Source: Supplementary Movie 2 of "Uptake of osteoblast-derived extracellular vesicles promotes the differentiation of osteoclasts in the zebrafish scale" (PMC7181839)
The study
The authors cut the epidermis area of a scale, a thin membranous bone in the skin, with fine scissors (about 400 µm) in adult zebrafish. They use live imaging and other assays to study how bone-resorbing osteoclasts and bone-forming osteoblasts communicate during healing.

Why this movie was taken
It is part of the basic description of the fractured-scale model. The fish is trap:GFP; osterix:mCherry double transgenic. Green is membrane-targeted GFP (GFP-CAAX) in osteoclasts; red is Lifeact-mCherry in osteoblasts. In intact scales, the brightest mCherry cells are limited to the scale edge region. It is a single merged-colour confocal view; the dotted line labelled "Fractured site" marks the cut, and white arrows added by the authors point to selected GFP+ cells. Filming starts 1.5 days after fracture; scale movies were captured every 3 or 5 min (which one is not stated here). No clock or scale bar is visible in the supplied frames, and total duration is not stated.

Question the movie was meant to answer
How do trap:GFP+ cells behave over time in a fractured scale, in position, shape, brightness and contacts with one another?

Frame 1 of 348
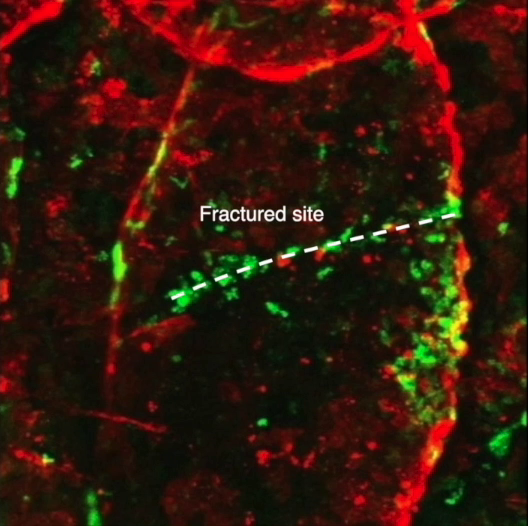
The tissue is a zebrafish scale, a thin plate of dermal bone kept in shape by two cell types. Osteoblasts, reported by osterix-driven Lifeact-mCherry, lay down matrix and are brightest along the growing rim. Osteoclasts, reported by trap-driven membrane GFP, dissolve bone. In vertebrates generally, osteoclasts arise from monocyte-lineage precursors that enlarge by fusing into multinucleated cells. The cut challenges this balance, because damaged bone probably has to be cleared before new matrix bridges the gap. The movie asks whether trap:GFP+ cells move, spread, brighten or join one another as this happens.

At 1.5 days, trap:GFP+ cells already line the cut, while the bone plate away from it holds only scattered ones. Most are small, rounded or short and oblong, either separate or in loose clumps, which would fit mononuclear precursors or young osteoclasts; nuclei are unlabelled, so this is a guess. A denser group sits along the lateral rim just below the cut, where the osteoblast band is thinner and the two markers overlap, meaning close contact or merely stacked cells. Only a few small mCherry+ bodies lie along the cut, so no osteoblast band spans it yet. GFP shows trap promoter activity, not resorption itself, and one frame cannot separate recruitment from local differentiation.

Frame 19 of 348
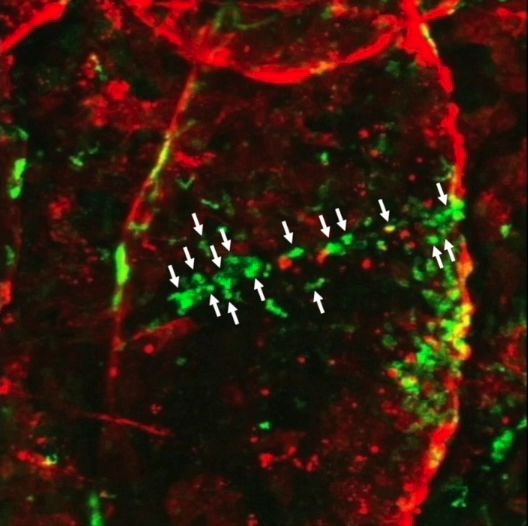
The trap:GFP+ cells are starting to gather into tighter groups along the cut, by short local movements rather than a long-range influx. In the group at the inner end of the cut, a small branched cell that lay just below the others has closed the gap and now touches them. Its neighbours nearest the middle of the cut have drawn into a denser, brighter patch. The marked cell below mid-cut behaves differently: it thins, extends processes and shifts slightly toward the inner group, as a crawling or probing cell would.

Osteoclast precursors elsewhere must come into contact before they fuse, so this crowding could prepare for fusion, but touching or overlapping membranes do not prove that cytoplasm is shared. The brighter patch may likewise be packed membrane rather than higher trap expression. The mCherry+ bodies beside the GFP+ cells at mid-cut barely move, and the osteoblast rim looks unchanged, so the early remodelling seen here is mainly among the trap:GFP+ cells.

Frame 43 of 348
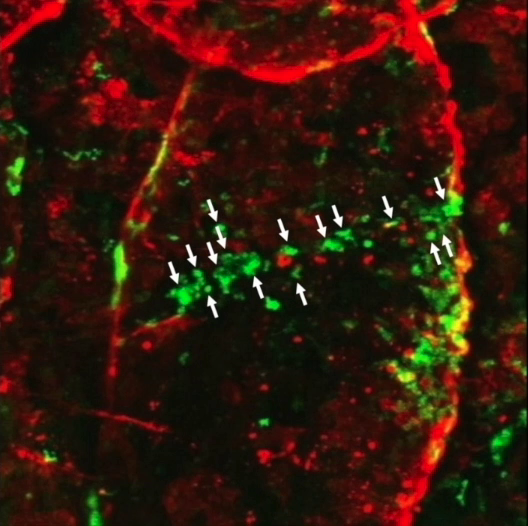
The trap:GFP+ cells go from gathering to close pairing, the step at which fusion becomes plausible. Just above the inner group, a dim marked cell moves toward a brighter neighbour; the two stay separate at first, then form one elongated body that rounds into a compact one. Elsewhere, fusing osteoclast precursors combine membrane and cytoplasm after contact, so this is a candidate fusion, although tight adhesion or overlap in depth would look the same. The small branched cell that touched the inner group earlier can no longer be told apart from its neighbours, which fits the same possibilities.

The marked cell below mid-cut keeps crawling toward the inner group, alternately rounding and extending processes, while an unmarked elongated cell nearby contracts into a rounded one. The inner group as a whole has not become one mass: a gap and separate rounded cells remain. The osteoblast rim holds steady, so contact-making still appears local and pairwise.

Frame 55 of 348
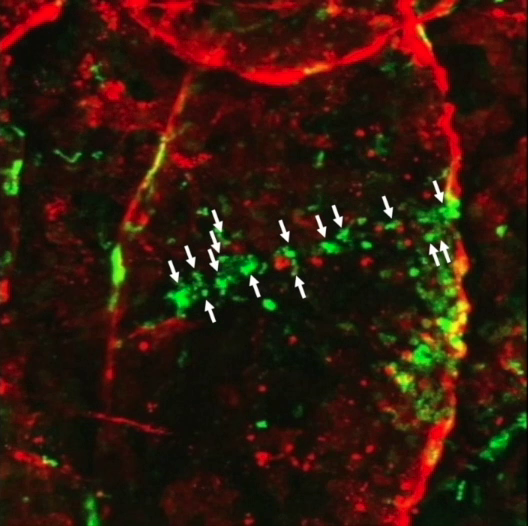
The trap:GFP+ cells keep reshaping and testing contacts, but no lasting merger is evident. The compact body above the inner group, my candidate fusion, is still rounded at the first step of this interval. At the next it has two unequal parts: a brighter one stays where the bright cell first sat, while a dimmer one extends toward the group. A single fused cell could stretch this way, but a loosely adherent pair starting to part fits better, so the fusion reading is weakened.

The marked cell below mid-cut lengthens and reaches toward the trap:GFP+ cell beside the mCherry+ body, coming close enough to touch it. This weakens the earlier idea of steady travel toward the inner group; local probing fits better. Within that group, a small round cell remains distinct between the two main clumps, so crowding has not yet produced one mass. The osteoblast rim stays steady.

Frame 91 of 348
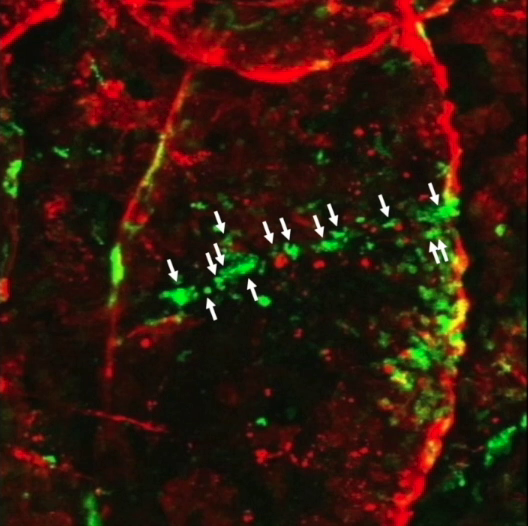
The trap:GFP+ cells along the cut sort their contacts: one earlier candidate fusion comes apart while two new unions form. The body above the inner group separates early in the interval. Its brighter cell stays in place, and its dimmer one crawls on past a faint mCherry+ patch until it meets the top of the inner group. The two had therefore only adhered.

The cell probing from below mid-cut joins its neighbour beside the mCherry+ body. The joined pair first keeps a trailing process, then draws it in and becomes compact, but a small lobe still stands out on its inner side. Fusion is possible, yet adhesion without shared cytoplasm would look the same.

In the inner group, the two bright cells on the side nearest mid-cut stretch toward each other and become one continuous, oblique body, perhaps by fusion. A little farther out, the neighbouring marked pair also draws closer, but its two cells can still be told apart. The small round cell between the inner clumps remains separate, so crowding alone does not ensure joining. The mCherry+ bodies and osteoblast rim hardly change, so osteoblasts have not visibly begun bridging the cut.

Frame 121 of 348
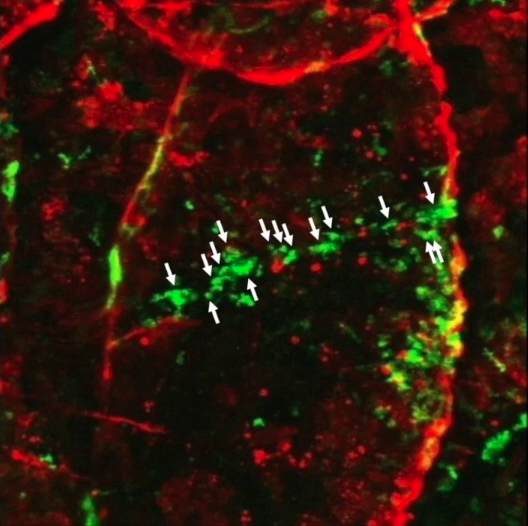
The trap:GFP+ cells keep cycling between compact and spread shapes while contacts are revised, and crawling brings another cell toward the inner group. The unmarked cell below mid-cut, rounded at first, flattens, bends and becomes irregular as it edges that way. Rounding was therefore a reversible pause, probably a change in adhesion and cortical actin, and it has come close to the group without clearly joining.

Beside the mCherry+ body, the joined pair comes apart. Its inner lobe pulls away early in the interval and stands as a separate small cell with its own arrow, then touches the compact cell again near the end. This argues against fusion there, since cells that share cytoplasm would not usually divide so soon. The compact cell meanwhile lengthens until its tip reaches the mCherry+ body, so it is also probing material of the osteoblast lineage.

The oblique body in the inner group persists but becomes lobed, so it could still be tightly packed cells. The outer marked pair remains two-lobed. No osteoblast band spans the cut.

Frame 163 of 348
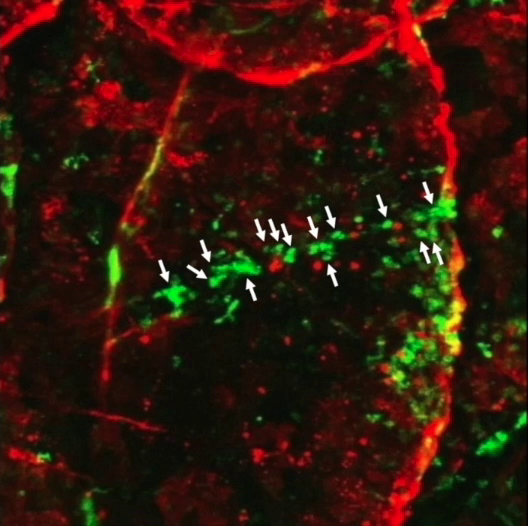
The trap:GFP+ cells at the inner group hold together loosely while contacts elsewhere loosen, so joining remains selective and reversible. The oblique body there opens at its inner end into a thin upper prong and a thicker lower lobe. These nearly part midway, then link again toward mid-cut, as adherent cells or one deformable cell could. The clump at the innermost end of the cut stays separate across a gap. The small round marked cell in that gap dims over successive steps and then disappears along with its arrow. It may have joined a neighbour, but fading first also fits leaving the focal plane or breaking up.

The unmarked cell below the group lengthens, branches and crawls away inward, so its earlier approach was probing rather than a step toward joining. Beside the mCherry+ body, the compact cell stays intact and its small inner neighbour is again clearly separate, which favours contact over fusion there. Nearer the rim, the oblong mid-cut body loosens into lobes, one extending toward an mCherry+ body, so it was probably a cluster of cells or one cell changing shape. A thin cell farther out rounds up. The osteoblast rim holds, and no band crosses the cut.

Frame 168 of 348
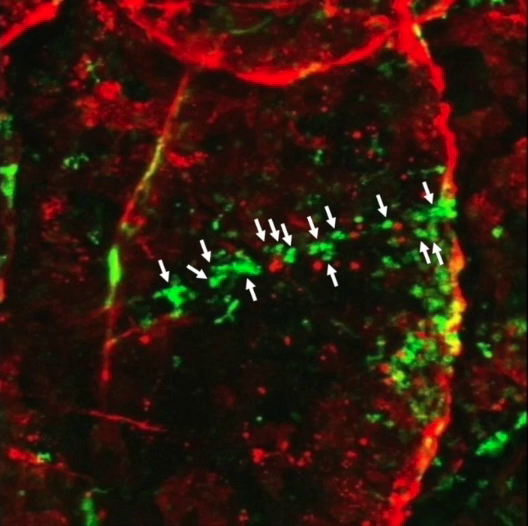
The trap:GFP+ cells and osteoblasts do not change over this interval. The lobed mass at the inner group, the branched cell below it, and the compact cell with its small neighbour beside the mCherry+ body all keep the same outlines and contacts, and the osteoblast rim is equally still.

No biological time passes here: the movie holds each captured time point for about six frames, and these frames all show the same one. The stillness therefore cannot count as evidence that the mass is stable or its cells have fused. The same holds explain why several cells seemed to change shape in one sudden step earlier, since each step spans the 3 or 5 min between captures. Whether the inner mass later moves as one cell or separates along its lobes would be a better test.

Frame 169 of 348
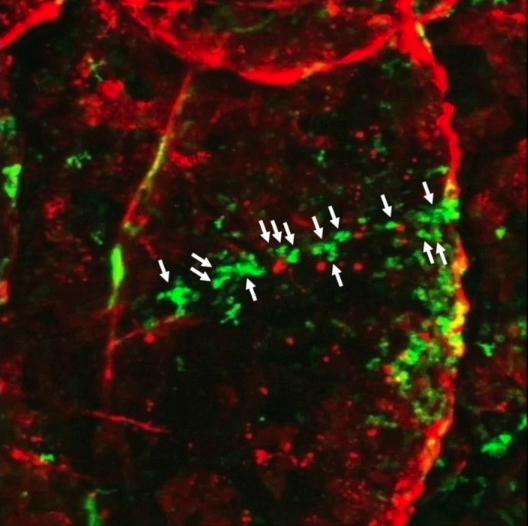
The trap:GFP+ cells resume small shape changes without any clear new union, now that the movie has moved on by one captured time point. Bone, osteoblast rim, mCherry+ bodies and trap:GFP+ cells all shift together, so that displacement is sample drift, not migration.

Relative to its neighbours, the branched cell below the inner group changes the spread of its processes and looks more irregular but barely travels, as a probing cell would. The thin cell farther out along the cut, recently rounded, flattens again and presses its end against the mCherry+ body already beside it; whether this contact signals anything is unknown. The inner mass stays continuous but lobed, with its inner end slightly rearranged. One step of apparent cohesion neither proves fusion nor rules it out.

The compact cell at mid-cut and its small neighbour remain distinguishable, again favouring contact over fusion. Osteoblasts still form no band across the cut.

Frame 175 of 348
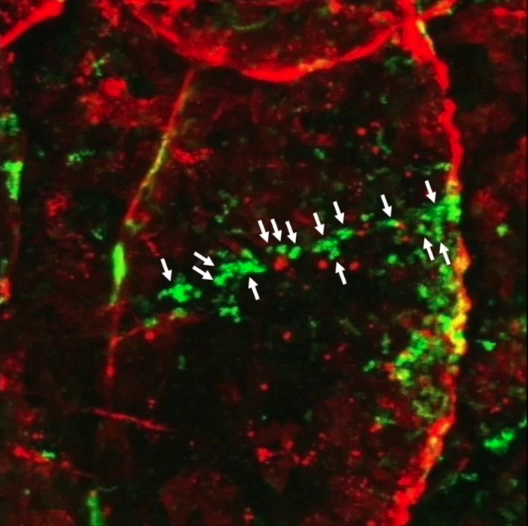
The trap:GFP+ cells keep remodelling their edges while staying in place, as crawling cells do when they probe without committing to a direction. Nothing changes until the last frame, when many cells change together in a single captured step.

In that step, the branched cell below the inner group pulls in its upper process and spreads sideways, and the marked cell at the innermost end of the cut withdraws its downward extension. Probably both are turning over actin-based protrusions. The thin cell nearer the rim extends its outer end onto the neighbouring mCherry+ body, and the two markers overlap at the junction, so a trap:GFP+ cell is now touching or lying over osteoblast-lineage material. Beside the other mCherry+ body, at mid-cut, the compact cell rounds and its small neighbours stand out as separate bodies, further weakening fusion there.

Near the rim, the two lower marked cells, previously separated from the patch above, now seem joined to it by a thin strand of GFP+ membrane. This may be a new contact, but overlap in depth could look the same. The inner mass remains lobed, and the osteoblast rim is steady.

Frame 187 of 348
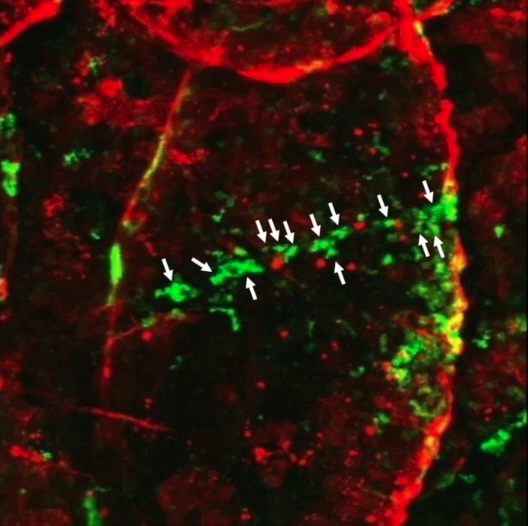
The trap:GFP+ cells at the inner group tighten their contacts, though not into a simple single outline. The two prongs at the inner end of the mass, marked separately until now, meet around a small dark gap, and one arrow replaces two. The authors evidently count one cell there, but that is their reading of the same membrane signal. A loop with a gap fits two cells touching at both ends as well as one fused cell.

Beside the mCherry+ body at mid-cut, the compact cell sends a tip along it and meets its small neighbour again. This contact has already come and gone, so it is still best read as reversible. The thin cell nearer the rim keeps overlapping its own mCherry+ body, which now carries GFP signal too, by close contact or stacking in depth. The branched cell below the inner group thins and sends a long process away from the cut, so it keeps probing without joining. Near the rim, the lower marked cells stay linked to the patch above as the strand shortens, making a real contact somewhat more likely.

A rounded mCherry+ body becomes distinct along the cut between mid-cut and rim, by arrival, brightening or entry into focus. Osteoblasts still form no band there.

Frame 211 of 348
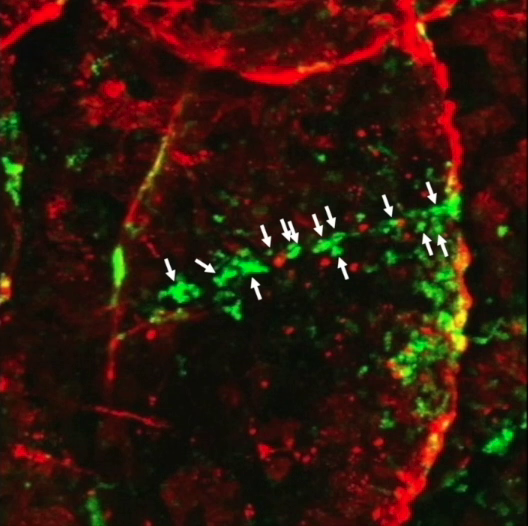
The trap:GFP+ cells beside the mCherry+ body at mid-cut draw together. Two of the three marked cells there close the gap early in the interval and stay pressed against each other, while the third, small and dim, remains apart on the inner side. A cleft is still visible between the two and both keep their arrows, so this is sustained adhesion and only a possible prelude to fusion. One of them also holds its tip against the mCherry+ body.

The inner mass loosens. It becomes notched late on, with its inner lobe again nearly distinct, so the earlier loop was not a stable union. The cell below it pulls in its long process and spreads close to that lobe, without a clear union.

Farther out, the mid-cut cluster extends a thin strand toward the marked cell nearer the rim, and the rim patch lengthens along the cut. The cells are probably following the damaged edge, by adhesion or local cues. The lower rim cells look separate again, weakening the link proposed earlier. Osteoblasts still form no band across the cut.

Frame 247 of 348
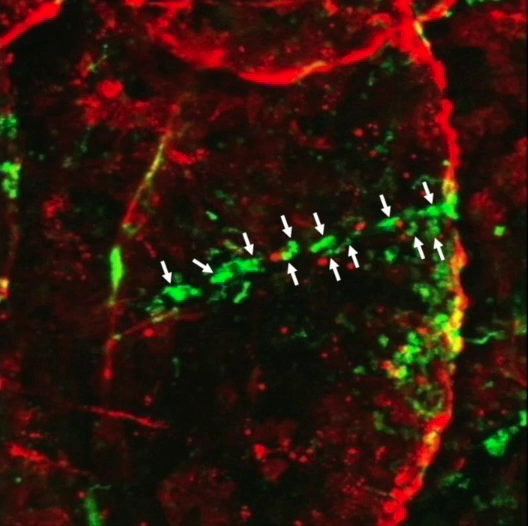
The trap:GFP+ cell beside the mCherry+ body at mid-cut now gains mCherry signal, a second kind of event besides joining. Its two lobes hold for several steps as one curved body with a tip against the mCherry+ body. Late on, the lower lobe swells against that body and its mCherry share nearly doubles, while other trap:GFP+ cells show no such rise. GFP+ osteoclasts in fractured scales are reported to take up osteoblast-derived vesicles [PMC10879286], so uptake of osteoblast material is plausible; a cell sliding over or under the mCherry+ body would look similar. The pair then becomes notched and ends with both lobes marked, which weakens the case for its fusion.

Farther out, two marked mid-cut neighbours lose the boundary between them by about a third of the way through, and their smooth, oblong body persists to the end under one arrow. This is one of the clearest candidate fusions, though shared cytoplasm is unproven. A dimmer cell below does not join; that area later thins into two small marked bodies, perhaps separating cells or processes.

The inner mass lengthens along the cut, and its lobes reconnect. The cell below narrows and remains separate. Nearer the rim, a marked cell becomes a compact spindle parallel to the cut, so the damaged edge probably guides cell shape. Osteoblasts still form no band there.

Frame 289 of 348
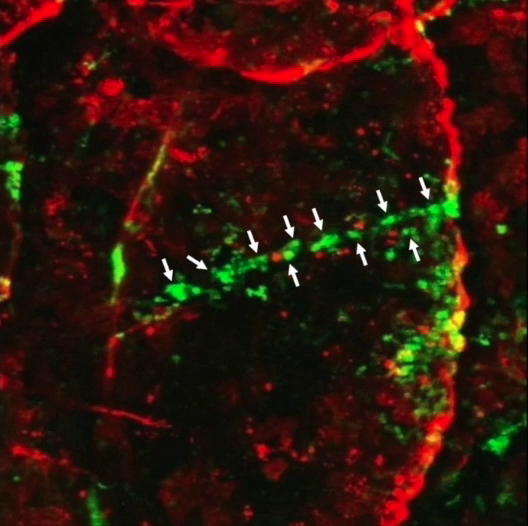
The trap:GFP+ cells settle into a more ordered but still broken chain along the cut, so candidate fusions now sit within a wider alignment with the damaged edge. Nearer the rim, the spindle cell extends a thin beaded strand outward until it reaches or overlaps the rim patch. The cells are probably following adhesive or chemical cues from the exposed bone.

Two contacts with mCherry+ bodies now diverge. At mid-cut, the lower lobe of the pair keeps its mCherry signal and the adjoining body gains GFP, so the association there lasts. The spindle instead pulls clear of its own mCherry+ body, which loses its GFP signal, so that overlap was only contact or stacking.

Below the mid-cut oblong body, the nearer small marked cell gradually becomes indistinguishable and loses its arrow, as fusion would predict, though thinning or leaving focus would look similar. Its neighbour instead compacts and moves into line, so it was a separate cell, not a process as I had allowed. One lower rim cell likewise blends into the patch above.

The inner mass stretches toward the mCherry+ body but becomes dimmer and more broken, which again argues against one stable fused cell. The cell below it re-branches without joining. Small mCherry+ bodies come to lie close beneath the mid-cut cells, but osteoblasts still form no band.

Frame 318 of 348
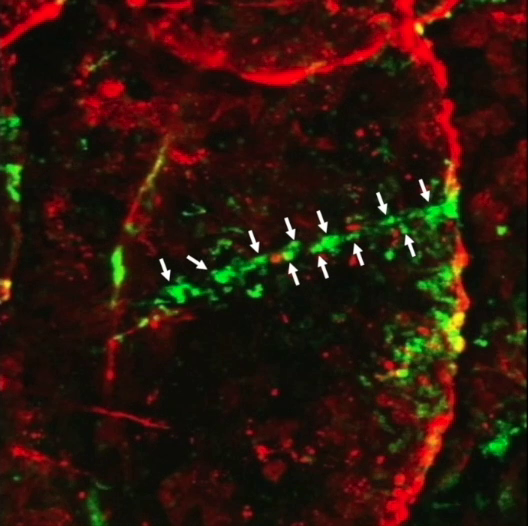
The trap:GFP+ cells keep tightening the chain along the cut while individual unions stay changeable. Midway through, the oblong mid-cut body becomes lobed and gains a second arrow on its lower side, and it stays that way to the end. Either a separate cell lay within or beneath it, or one cell reshaped; I was too confident in calling it one of the clearest candidate fusions.

The compact marked cell just rimward flattens along the edge, extending toward the spindle cell. The remaining marked lower rim cell crawls inward and up until it lies close beneath that spindle, without clearly merging. The spindle's outward strand thickens, then thins again, as a dynamic process would.

The inner mass regains continuity toward the mCherry+ body, so its earlier break was reversible, and the cell below it compacts again without joining. The mCherry+ bodies near mid-cut shift slightly among the trap:GFP+ cells, keeping the two lineages close enough to signal, but osteoblasts still form no band.

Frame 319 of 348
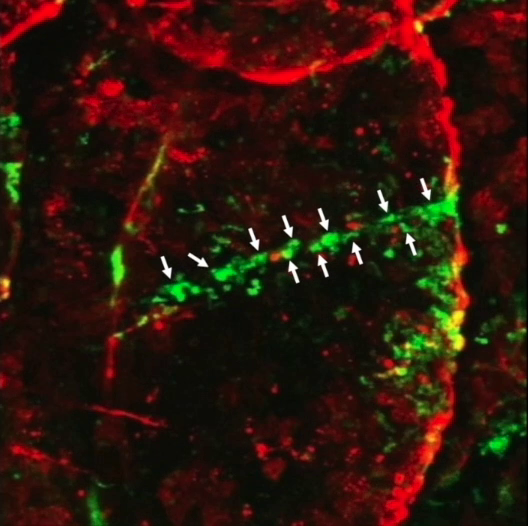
The trap:GFP+ cells make one small round of edge remodelling without gaining or losing a clear union, so the chain along the cut keeps its order. The scale, its osteoblasts and the chain shift slightly together, which is sample drift rather than migration.

Relative to their neighbours, the cells change only in outline. The mid-cut body keeps both marked lobes, with a slightly deeper notch between them and a small bulge beneath, which fits adherent cells or one lobed cell better than a smooth fused one. The patch at the rim looks a little fuller and more continuous where it meets the osteoblasts, probably through membrane spreading, though one step cannot separate this from a small focus change. The lower rim cell stays close beneath the spindle without merging.

The unmarked cell below the inner group remains compact and apart, and osteoblasts still form no band across the cut.

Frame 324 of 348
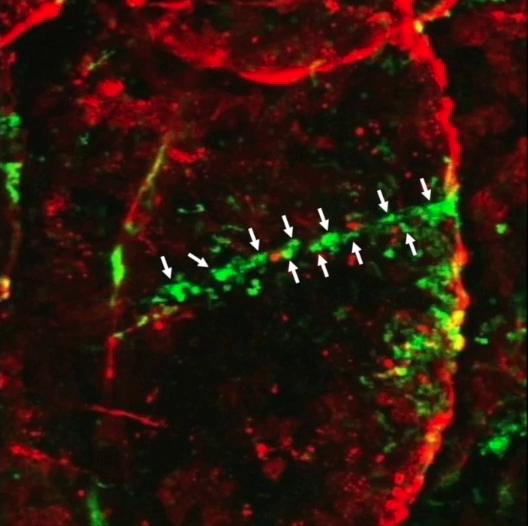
The trap:GFP+ cells and osteoblasts do not change over this interval. The two-lobed mid-cut body, the spindle with its strand toward the rim, the lower rim cell beneath it and the compact cell below the inner group all keep their outlines and contacts, and the osteoblast rim and the gap in the osteoblast band across the cut are unchanged too.

These frames hold one captured time point again, so no biological time has passed. The unchanged lobes and contacts therefore say nothing new about fusion or about how stable the chain is. Because each captured point is held for about six frames, my earlier statements that a union lasted "to the end" of an interval rest on only a few independent time points.

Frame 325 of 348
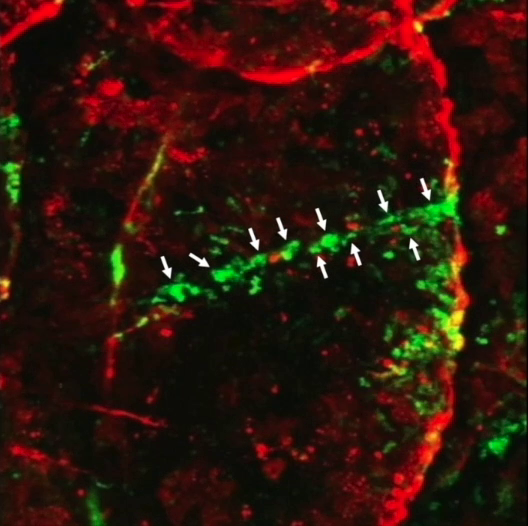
The trap:GFP+ pair beside the mCherry+ body may be joining again. Its two lobes, marked separately until now, carry a single arrow, so the authors evidently count one cell. The membrane itself has hardly changed, though: a slight waist remains between the lobes, and this pair has already looked merged and then notched again. Shared cytoplasm is therefore no better supported than before, and renewed adhesion fits equally well.

Elsewhere, cells change shape without a clear union, in a single step after the held time point. The lower rim cell spreads from a short oblique body into a broader crescent beneath the spindle, lying more parallel to the cut, as if it too is aligning with the damaged edge. The unmarked cell below the inner group lengthens and becomes lobed again, so its compaction was another reversible pause. The mid-cut body keeps both marked lobes, and osteoblasts still form no band across the cut.

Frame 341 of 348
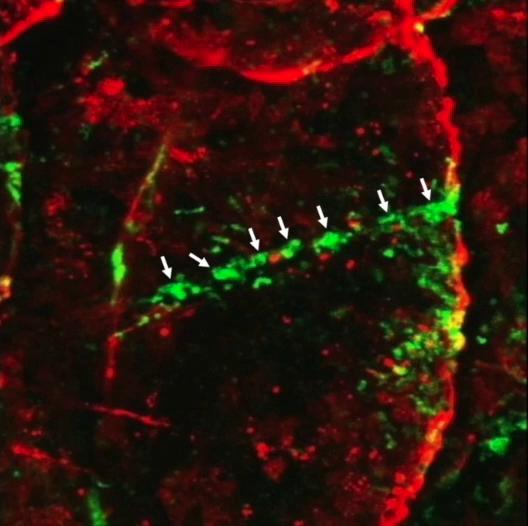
The trap:GFP+ cells at mid-cut and near the rim consolidate into fewer, thicker bodies, as stepwise osteoclast fusion would predict. First, the small marked cell rimward of the two-lobed mid-cut body is drawn against it and loses its separate arrow. In the next step the lower lobe can no longer be told apart either, leaving one broad body with a single arrow and a short beaded process toward the rim. The lower rim cell thins, then blends into the spindle above it and loses its arrow.

The authors evidently count these as unions, but similar lobes have come apart before, and the final frames probably hold one time point, so persistence is barely tested. As the mid-cut cells draw together, their link to the spindle thins, so consolidation also opens a gap in the chain.

The unmarked cell below the inner group stretches parallel to the cut without clearly joining. Osteoblasts still form no band across it.

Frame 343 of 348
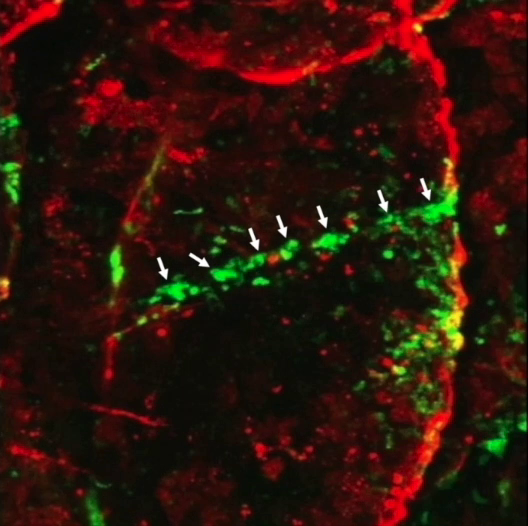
The trap:GFP+ unions formed in the last step survive another small round of remodelling, the first real test of whether they persist. The broad mid-cut body stays single, and its beaded outward process draws in slightly. The spindle and the lower cell that blended into it also remain inseparable. Fusion gains a little support, but one further captured step cannot exclude tight adhesion.

Beside the mCherry+ body, the trap:GFP+ pair shows two rounder lobes with a clearer waist, although the authors still mark one cell, so adhesion without fusion remains at least as likely there. The unmarked cell below the inner group shortens from its stretched, curved form into a compact oval, and a separate small cell below the spindle rounds up, both probably by retracting protrusions.

The scale as a whole drifts slightly. The gap between the mid-cut body and the spindle persists, and osteoblasts still form no band across the cut.

